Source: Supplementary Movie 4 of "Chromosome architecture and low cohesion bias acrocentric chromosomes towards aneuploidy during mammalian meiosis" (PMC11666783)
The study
The authors label classes of chromosomes in live pig oocytes, matured in culture after collection from young sows (gilts), and compare how acrocentric chromosomes (centromere near one end) and metacentric chromosomes (centromere near the middle) behave in meiosis.

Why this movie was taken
It is one of several example films of the first meiotic division. The oocyte was injected with mRNAs and otherwise not perturbed. Green is Acrocentric-TALE-GFP, which binds a repeat near the centromeres of the six acrocentric chromosome types; metacentric chromosomes do not carry it. Magenta is mScarlet-hCENPC (kinetochores); blue is H2B-SNAPf (chromosomes). Single panel, a projection of 22 sections 1 µm apart. The printed clock is hours:minutes, from -01:40 to 04:20, with 00:00 set at anaphase onset; images were taken every 4 min. Printed text names the stage, and an added arrowhead points out an object of interest. No scale bar is visible in the frames supplied.

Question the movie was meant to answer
How do the individual chromosomes, with and without the acrocentric label, move during the first meiotic division, and where does each end up?

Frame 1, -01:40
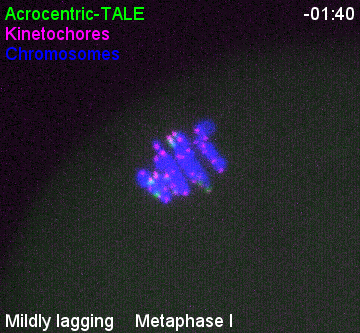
This is a pig oocyte about 100 minutes before anaphase I, with its homologous chromosomes still joined as bivalents and held under tension on a spindle near the cell surface. A pig oocyte has 19 bivalents, six of them acrocentric. From other work, chiasmata, secured by cohesin along the arms, link the homologs, while each homolog's paired sister kinetochores attach to microtubules from one pole. When separase cuts arm cohesin, the homologs part, one set going to a small polar body and the other staying in the egg.

The H2B-labelled bivalents lie side by side in a band roughly parallel to the nearby cortex, their long axes pointing toward it. CENPC foci sit toward both the cortical and inner sides, as expected for bi-oriented homologs, so the unlabelled spindle probably stands perpendicular to the cortex. Acrocentric-TALE marks only a few kinetochore regions, including foci at opposite ends of one central bivalent, probably a homolog pair. Others lie at one edge of the plate; a rounded chromosome mass at the other edge lacks clear label. Overlap in the projection prevents counting every bivalent.

The experiment asks whether acrocentrics and metacentrics separate differently. The printed "mildly lagging" anticipates a delayed chromosome; none is evident yet.

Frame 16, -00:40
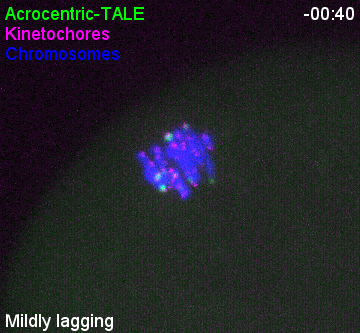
The bivalents remain in metaphase I: their homologs have not parted, and CENPC foci still sit toward both the cortical and inner ends of the chromosome mass. Probably securin and cyclin B still hold separase in check, leaving the arm cohesin intact. The chromosomes nevertheless keep moving. The rounded, unlabelled mass at one plate edge shifts inward until it overlaps its neighbours, and the band becomes narrower and more crowded. This could be bivalents tightening their alignment, or the spindle turning about its long axis, which would change how they overlap in projection.

The cortical Acrocentric-TALE cluster progressively resolves into two separate foci, probably centromeres of two different bivalents. The inner focus stays at the tip of a thin chromatin strand, consistent with poleward pull on an end-positioned centromere. With two possible cortical partners, the homolog pairing I proposed earlier is less certain. No chromosome is lagging yet.

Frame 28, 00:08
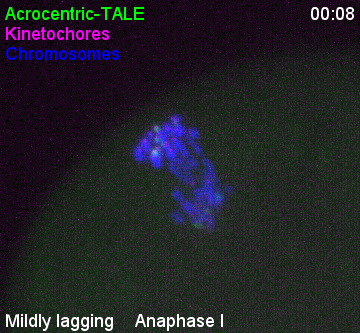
The oocyte has entered anaphase I. The bivalents stay joined through 00:00, then the homologs part into two sets by 00:08, one against the cortex and one deeper. A long hold followed by such quick release fits switch-like separase activation, which removes arm cohesin while centromeric cohesin, from other work, keeps sister chromatids together. The direction of separation supports a spindle standing steeply, if a little obliquely, to the cortex.

Before release, at -00:24, a slender bivalent at the plate edge appears to carry Acrocentric-TALE at both its cortical and inner tips, making these two foci the likelier homolog pair.

Acrocentric-TALE foci now lie in both sets, so labelled homologs are reaching both poles, though individual foci cannot be traced through the fast split. H2B-labelled chromatin still spans the gap, with little clear Acrocentric-TALE. It could be trailing arms or late-separating chromosomes, so a true laggard cannot yet be named.

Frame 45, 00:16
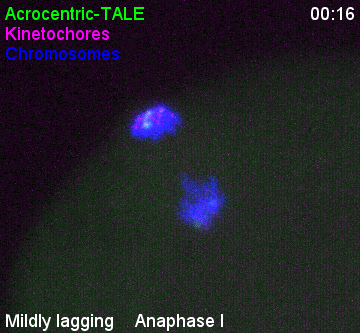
The homologs complete their separation, and a mildly lagging chromosome catches up within about four minutes. At 00:12 a faint strand of H2B-labelled chromatin, annotated as metacentric, still lies in the midzone near the inner set, with no clear Acrocentric-TALE. A shorter projection trails from the cortical set toward it, possibly its homolog. By 00:16 the midzone is clear: the strand has probably joined the egg's set, perhaps as one of the two chromatin horns still facing the gap. Some chromatin spanning the gap at 00:08 was therefore late-separating.

Its rapid recovery favours a brief delay, such as slow release of arm linkages or transient opposing attachments, over lasting misattachment; its kinetochore is too dim to decide.

The cortical set moves outward and compacts, while the inner set's poleward end barely shifts. Acrocentric-TALE foci remain toward the cortical side of one set and the deep tip of the other, as expected if centromeres lead and arms follow.

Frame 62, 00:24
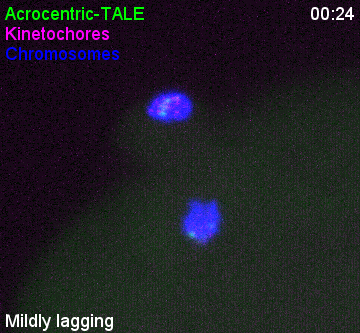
The oocyte is now starting to pinch off the first polar body while the spindle midzone probably lengthens between the two chromosome sets. At 00:16 the egg's surface only begins to bulge over the cortical set. A clear shoulder stands on either side by 00:20, and by 00:24 the cytoplasm, visible through its diffuse fluorescence, bulges around that set and narrows behind it. From other work, midzone signalling activates RhoA, and actomyosin then constricts the cortex; neither is labelled here.

The sets move nearly 30% farther apart. The egg's own set does not travel deeper: the whole egg body shifts away from the bulge, and that set shifts less than the nearby surface does. The cortical set therefore supplies most of the separation, riding outward in its growing bulge. In mouse oocytes, actin drives the anaphase spindle into the cortex so that it protrudes (PMC6168559); a similar push, together with midzone elongation, would fit.

The former laggard leaves no chromatin in the division plane, so it should not obstruct the furrow. The egg's chromatin horns shorten and both sets compact, while Acrocentric-TALE persists in each. At the egg's set it still marks the deep end, consistent with centromeres leading.

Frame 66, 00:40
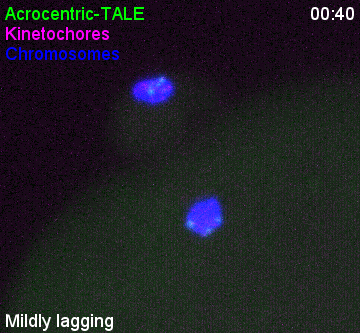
The oocyte has nearly finished elongating its anaphase spindle and is now mainly closing off the first polar body. The two chromosome sets move roughly 15% farther apart, almost all of it by 00:32. The gap then holds steady, and their later shared shift is probably whole-oocyte drift. Meanwhile the indentations deepen on both sides, leaving the polar body a rounded lobe with a darker cleft behind it. The furrow is probably tightening around the compacted spindle midzone, but without a membrane or actin marker, neither its closure nor abscission can be judged.

In the egg's set, the two chromatin horns merge into one blunt tip by 00:28 and the mass rounds up. The former laggard, if it is there, is no longer distinguishable, and no chromatin lies in the division plane. Three Acrocentric-TALE foci now stand out on that set's deep side and flanks, still fitting centromeres facing the pole. The polar body's set keeps several foci, more central, perhaps because it has tilted. Neither set shows nuclear-like swelling.

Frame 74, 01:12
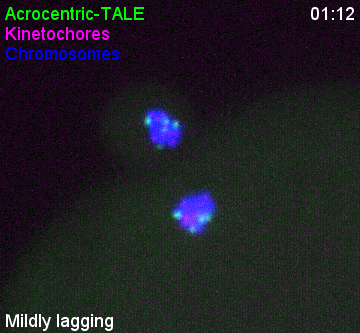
The oocyte is leaving anaphase I and probably starting to assemble the meiosis II spindle, without an interphase. The two chromosome sets now come back together: the gap shrinks by about 10% by 01:00, then drops quickly between 01:08 and 01:12, ending roughly a third shorter. In that last step the egg's set only slides slightly sideways, while the polar body's set crosses its own rounded lobe, which stays in place. The Acrocentric-TALE foci keep nearly the same pattern as they cross, so the set shifts mainly as a unit. The midzone spindle may have lost its stiffness or come apart, removing a strut that held the set against the far side of the polar body; some rolling inside the lobe could add to it, and microtubules are not labelled.

The polar body's mass also loosens, becoming notched and lobed by about 01:04 to 01:08. The egg's set keeps a smooth outline but enlarges a little, with brighter Acrocentric-TALE foci at its margins and CENPC foci inside. This fits condensed chromosomes beginning to resolve from the anaphase clump as CDK1 activity rises again, known from other oocytes; no nucleus forms. Acrocentric-TALE foci remain in both sets, and no chromosome is stranded between them.

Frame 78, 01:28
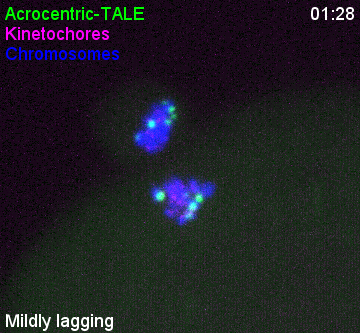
The egg's chromosomes are resolving from the anaphase clump, probably as prometaphase II begins. The set spreads to about a third more than its former width along the cortex. From 01:20 chromatin knobs push out of its edge, and by 01:28 single chromosomes stand out at both flanks, each beside a bright Acrocentric-TALE focus: one around its focus, the other as an unlabelled arm extending outward from it. Both are therefore probably acrocentric. In other cells, rising CDK1 activity reverses anaphase clustering, and new spindle microtubules pull chromosomes apart; microtubules are unlabelled here.

Anaphase polarity is fading too. The egg's Acrocentric-TALE foci, formerly biased to the deep side, now line one flank and sit alone on the other, while CENPC foci scatter through the mass.

The polar body's set elongates and turns, but stays more compact. The gap shrinks by a further 16% or so, now more gradually and mainly because the egg's set moves toward the cortex, which itself stays put. This suggests residual midzone contraction or cortical anchoring rather than only polar body rolling.

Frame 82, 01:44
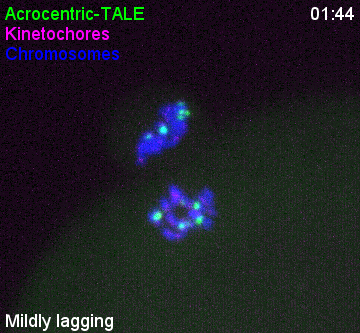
The egg's chromosomes are reorganising into a ring, probably the prometaphase II arrangement around a young spindle. The clump first opens by 01:36, with arms splaying outward; one labelled chromosome briefly comes away from the group at 01:40 and is drawn back by 01:44, when a chromatin-free centre is clear. In several labelled chromosomes the Acrocentric-TALE focus lies toward the centre and the arm points outward. In other cells, such rings form when microtubules capture kinetochores at the spindle's surface while chromokinesins and microtubule growth push arms away. Seeing the ring face-on suggests a spindle axis near the line of sight, roughly parallel to the cortex, but microtubules are unlabelled.

The polar body's set so far only lengthens into a rod, and a CENPC-bearing tip emerges from it. It shows about six Acrocentric-TALE foci, matching six acrocentric types; the egg shows roughly five, though overlap could hide one. The two sets no longer approach: the gap was smallest at 01:28 and has since widened by about a tenth, so whatever drew them together has ceased to act or is being outweighed.

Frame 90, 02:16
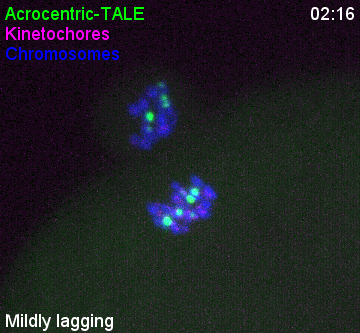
The egg's chromosomes are giving up their ring, probably as the young meiosis II spindle draws them toward a plate. The ring narrows but keeps its open centre until 02:04; by 02:12 chromosomes fill it, leaving an oblique band with arms splayed at its edges. Chromosomes may be congressing inward, or the ring may be tilting so that its centre is hidden in projection; unlabelled microtubules leave this open. Several Acrocentric-TALE foci remain inside the band, still fitting centromeres held inward with arms outside. A faint focus on a protruding chromosome brings the egg's count to about six, matching the six acrocentric types.

The polar body's chromosomes now individualise too, later than the egg's. The CENPC-bearing tip separates by 01:56, with no clear Acrocentric-TALE, and abuts its neighbours again by 02:16 as the rod opens into an arc. The sets move a further 13% or so apart by 01:52 and then hold that distance, because the egg's set settles back from the cortex. Any midzone pull has therefore probably ended, and the growing meiosis II spindle may be what sets the new position.

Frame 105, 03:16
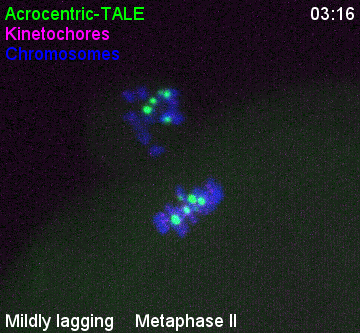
The egg's chromosomes congress into a metaphase II plate, as the annotation marks by 03:08. The broad band narrows unevenly, loosening again around 02:44 before tightening. By 03:16 the four brightest Acrocentric-TALE foci lie nearly in line along its middle, with arms splayed outward. Opposing pulls on sister kinetochores, still joined by centromeric cohesin, probably centre them. From other work, Emi2 then restrains the APC/C, holding the egg until fertilisation.

The plate looks nearly edge-on and roughly parallel to the cortex, so the unlabelled spindle probably now stands steeply to it. My line-of-sight axis for the ring no longer holds; the spindle has probably turned. Two fainter foci bring the egg's total to about six, supporting balanced acrocentric segregation.

The polar body's chromosomes instead scatter without forming a plate. One lacking clear Acrocentric-TALE separates toward the egg by 02:36, probably the tip noted earlier. This suggests no well-organised bipolar spindle there.

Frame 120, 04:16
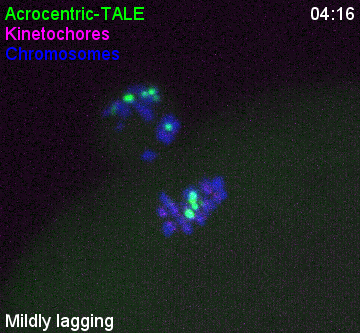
The egg stays in meiosis II without entering anaphase: its chromosomes remain one set through 04:16, as expected if Emi2 is holding the APC/C in check. The plate is not rigid, however. It stays narrow and elongated until 03:56, narrowest at about 03:52, then widens by roughly a quarter from 04:00 on, revealing separate arms and CENPC foci. Acrocentric-TALE foci shift from a row along the plate to a column across it. The spindle is probably tilting to expose the plate's face, perhaps also turning about its axis, though loosening alignment is possible without a microtubule marker.

The polar body's chromosomes form an open ring from about 03:44 to 03:56; it opens on one side from 04:00, and by 04:16 a labelled chromosome group lies apart. Unstable microtubule organisation could explain this. Beside the isolated chromosome without clear label, a second, fainter unlabelled piece separates from about 03:36 and drifts back toward the polar body's group. It could be another small chromosome or a sister chromatid coming loose. The isolated chromosome stays near the egg but does not join it.

About six Acrocentric-TALE foci in each set still support balanced acrocentric segregation. The former metacentric laggard probably remains in the egg, but can no longer be traced.

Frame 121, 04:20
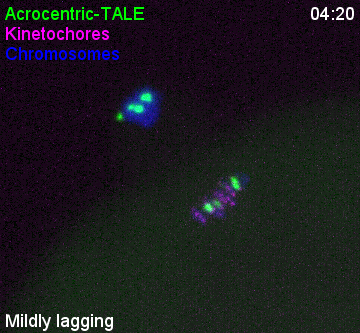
The egg is in a tight metaphase II plate lying roughly parallel to the cortex, with no sister separation, so the arrest holds. Several CENPC foci lie in pairs across the plate, and one Acrocentric-TALE focus is drawn out the same way, as expected if sister centromeres are pulled toward opposite poles while cohesin still joins them. So compact a plate argues against a permanent loss of alignment at 04:16, though it cannot say whether the spindle tilted back or the chromosomes realigned.

The polar body's chromosomes, spread in separate groups at 04:16, are now one smooth mass; their CENPC, already very faint at 04:16, is not detectable. This could be collapse or early degeneration, or a restitution-like clump. The isolated chromosome is no longer visible, and one Acrocentric-TALE focus sits just outside the mass.

H2B signal falls by about 70% in the egg but only by about a quarter in the polar body, while the egg's CENPC persists, so a uniform change of settings cannot explain it. So large a change in four minutes suggests a longer gap, perhaps with altered imaging as well, and its speed should not be trusted. Foci now overlap too much to recount. The earlier counts, near six per set, remain the evidence for balanced acrocentric segregation; the metacentric laggard's final place is inferred.

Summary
In this pig oocyte, arm cohesion holds homologs together as bivalents until, from other work, separase cuts arm cohesin; centromeric cohesin keeps sister chromatids paired for meiosis II. The bivalents stayed joined at a metaphase I plate from -01:40 to 00:00, then parted into a cortical and a deeper set by 00:08. A chromosome annotated as metacentric lagged at 00:12, and the midzone was clear by 00:16. The polar body bulged out between 00:16 and 00:24, carrying the cortical set outward while the egg's set sank no deeper; the sets were farthest apart at about 00:32–00:36. They then drew together until 01:28, most sharply at 01:08–01:12, and partly separated again by 01:52. With no nucleus forming, the egg's chromosomes individualised by 01:28, formed a ring by 01:44 and reached a metaphase II plate by about 03:08. The plate widened from 04:00 and was tight again at 04:20 but showed no anaphase II, consistent with Emi2-dependent arrest. The polar body's chromosomes individualised later, made only a transient ring and formed no lasting plate. Spindle, cohesin and CDK1 activity were not labelled.

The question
The movie answers partly. Acrocentric-TALE foci lie in both sets from 00:08, and about six could be counted in each (01:44–04:16), as balanced acrocentric segregation predicts. No clearly labelled acrocentric was seen lagging. One chromosome without clear label, annotated as metacentric, lagged near the egg's set at 00:12 and had left the midzone by 00:16. It probably joined the egg, but its kinetochore was too dim and later chromosomes too crowded to trace it. Most unlabelled chromosomes, and individual homologs through the fast split at 00:00–00:08, cannot be followed. One oocyte cannot show whether metacentrics lag more often; in a companion movie of the same study (Supplementary Movie 5), the severe laggard carries the acrocentric label.

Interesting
1. The polar body's chromosomes individualise and briefly form a ring (about 03:44–03:56), then appear as one smooth mass at 04:20. In two companion oocytes (Supplementary Movies 3 and 5) most of the polar body's chromosomes stay in one compact group, so this is not the rule. This polar body may retain M-phase activity but lack a stable bipolar spindle. I am confident of the ring, less so of the mass, because 04:20 probably follows a longer gap. Tubulin and a CDK1 sensor, imaged continuously, would test this.

2. The two sets approach by almost half between 00:32 and 01:28, then recover part of the distance by 01:52. The same companion oocytes do this too: their gaps shrink by about 30% and 50% around the time the chromosome masses loosen, then widen again. That recurrence makes chance polar body rolling a weaker explanation and favours a timed event, such as midzone collapse removing a strut before the meiosis II spindle repositions the egg's set. I am fairly sure the approach is real, not of its cause. Measuring distances in three dimensions with a midzone marker, then cutting the midzone by laser, would decide.

3. Several acrocentric centromeres face inward in the egg's prometaphase II ring, with arms outward (01:44). Spindle capture and arm-ejection forces could arrange them so. I am fairly sure of the pattern, not its cause. Tubulin imaging and chromokinesin depletion would test it.

